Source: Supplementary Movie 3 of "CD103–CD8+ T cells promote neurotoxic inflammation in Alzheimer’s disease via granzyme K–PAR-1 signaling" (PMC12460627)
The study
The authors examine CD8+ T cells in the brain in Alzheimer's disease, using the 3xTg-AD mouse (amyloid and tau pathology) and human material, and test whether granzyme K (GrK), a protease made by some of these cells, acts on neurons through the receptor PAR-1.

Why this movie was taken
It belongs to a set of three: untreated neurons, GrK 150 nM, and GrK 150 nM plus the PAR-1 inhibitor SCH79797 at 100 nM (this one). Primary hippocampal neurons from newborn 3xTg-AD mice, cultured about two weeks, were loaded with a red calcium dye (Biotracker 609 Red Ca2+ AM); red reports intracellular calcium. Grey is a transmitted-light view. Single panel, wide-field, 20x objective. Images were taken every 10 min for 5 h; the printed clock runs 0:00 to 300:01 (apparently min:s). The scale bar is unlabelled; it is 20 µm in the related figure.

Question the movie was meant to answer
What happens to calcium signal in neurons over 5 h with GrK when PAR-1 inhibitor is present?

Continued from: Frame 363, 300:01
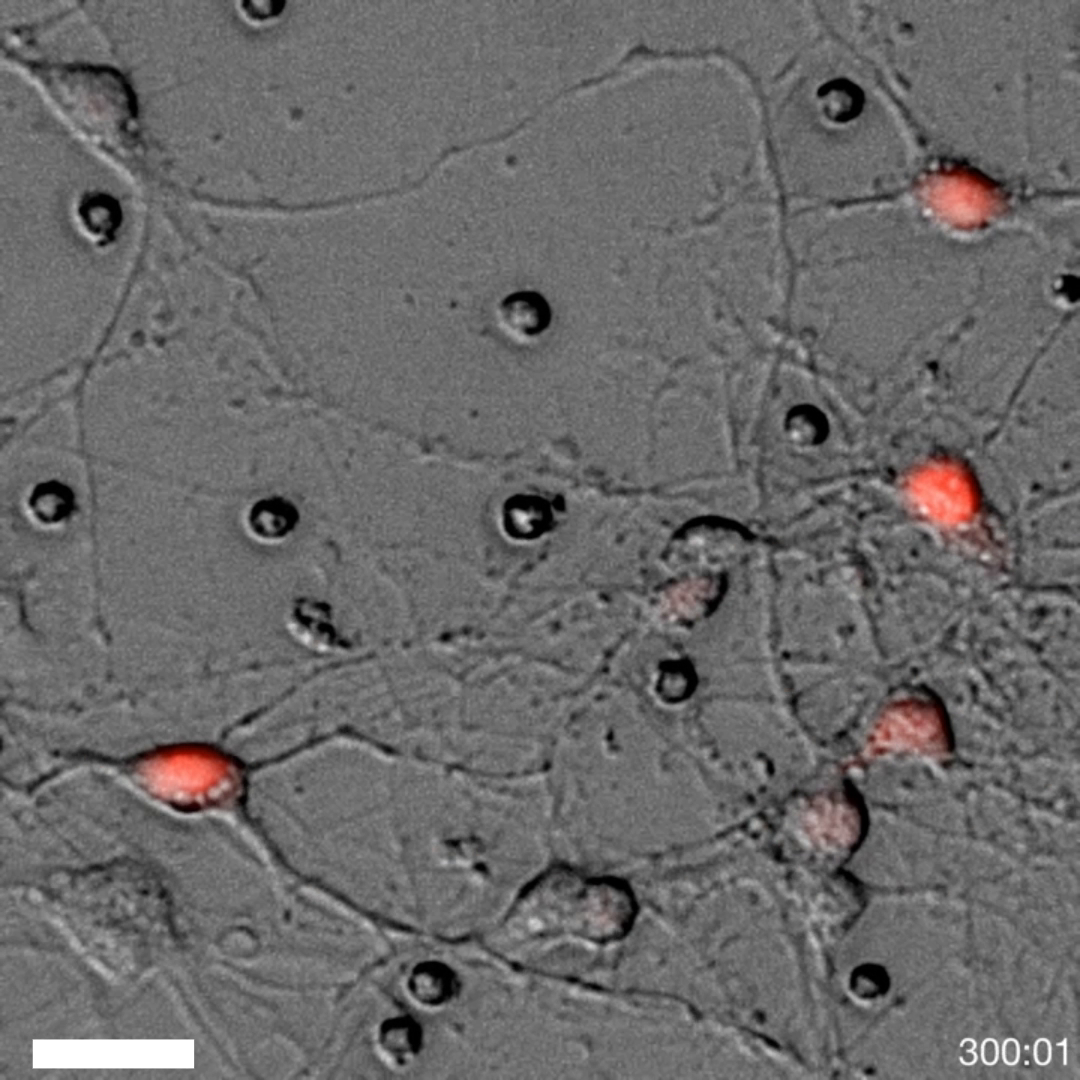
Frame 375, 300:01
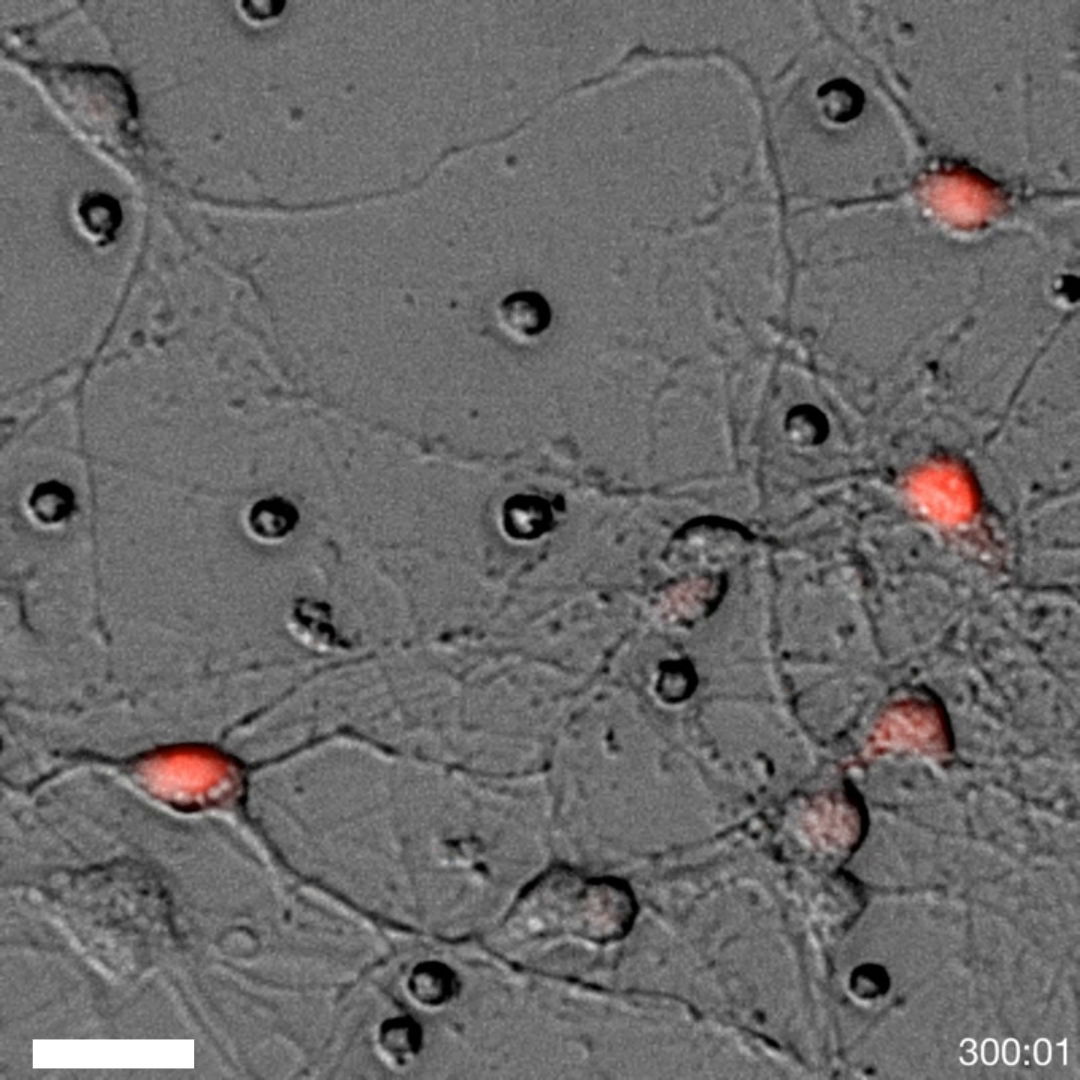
The neurons show no further calcium change because no new time has passed: the clock stays at 300:01, and this is the last acquisition held on display. The persistence of each Biotracker signal here therefore adds no evidence for a plateau, and the far neuron's faint onset still rests on three acquisitions, the first barely above threshold.

The held view does show where the signal ends. In the dark-edged raised cell it runs into the short process toward the granular cell, and in the raised neuron weak, mottled signal fills the tapering region that leads away from the bright patch. Calcium, or dye in organelles, probably extends into the base of a process in both, although flat glia underneath could contribute. Longer neurites remain continuous and without visible signal, apart from a few very weak specks on the vertical process beside the flat cell. Loading stays mainly somatic at the end, and whether these cells would recover or die lies beyond this recording.

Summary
Neurons keep cytosolic calcium low by pumping it out and into the ER. In other systems, a protease that cuts PAR-1 can tip this balance through Gq and IP3-driven ER release. Here, with GrK and the PAR-1 inhibitor SCH79797 present, no cell shows visible Biotracker signal for the first hour. The raised neuron in the crowded cluster begins at about 61 min and climbs to the end. The spindle-shaped neuron loads for good from 121 min and also climbs to 300 min. The upper-edge neuron loads faintly from about 131 min, surges about sixfold between 250 and 270 min, peaks at 280 and falls by about a fifth. From about 140 min weaker signal appears in the rounded granular cell, one of the paired cells, the dark-edged raised cell (from 190 min, rising steadily), the lower central cell and, at 280 to 290 min, the far neuron. Onsets are scattered, so cells probably lose calcium control individually. Several cells reshape reversibly, and the main neurites stay continuous.

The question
With GrK and SCH79797 present, calcium signal still rises, but late, unevenly and mainly in cell bodies: one weak cell at 80:55, two clear loaders plus weak cells at 170:34, and three strong neurons, one moderate and four weak cells by 300:01. The cell at the cluster's base and the broad granular cell never load visibly.

The companion movies place this nearer the untreated field. Untreated neurons show nothing until about 160 min, then load three cell bodies strongly and two weakly. With GrK alone, specks are present in one cell at the start, many cells load from about 140 min, and nearly every cell body is loaded at 300 min. Signal covers about 265 µm² untreated, 490 with inhibitor and 2,200 with GrK alone. This is what PAR-1-dependent loading predicts, but it rests on one field per condition, with different cell numbers and possibly different display scaling. The inhibitor field also starts earlier than the untreated one. Because untreated cells load too, culture stress or slow dye accumulation probably explains part of the rise. Incomplete block is plausible, since 100 nM is close to the reported IC50 of 70 nM; general toxicity is less likely, since 1 µM for three weeks left hippocampal dendrites unchanged (PMC4904007). Granzyme K also cleaves PAR-2, though without a calcium flux in the cells tested (PMC9321427).

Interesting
Touching cells differ. The central two-lobed body separates into two at about 190 min; the lower loads while the upper stays almost silent, and only one of the paired cells shows specks. PAR-1 level could matter: a PAR-1 agonist raised calcium in 19 of 144 acutely dissociated dentate neurons and 86 of 248 non-neuronal cells (PMC3170262). I am fairly sure of the difference, not the cause; staining the same cells for PAR-1, neuronal, glial and death markers would test it.

The upper-edge neuron surges after two hours of weak loading, then partly recovers while other loaders still climb. Calcium-induced release or a mitochondrial failure that reverses could do this. The surge and decline are clear, the mechanism a guess. Faster ratiometric imaging with a mitochondrial potential dye, with or without ER-release blockers, would test it.

The raised and spindle neurons climb smoothly, without a plateau, yet their long neurites stay continuous; only short proximal stretches gain mottled signal. A slow climb could be calcium, or dye gathering in the cell. A genetically encoded sensor, ionomycin calibration and longer recording would separate these and show whether neurites fail later.

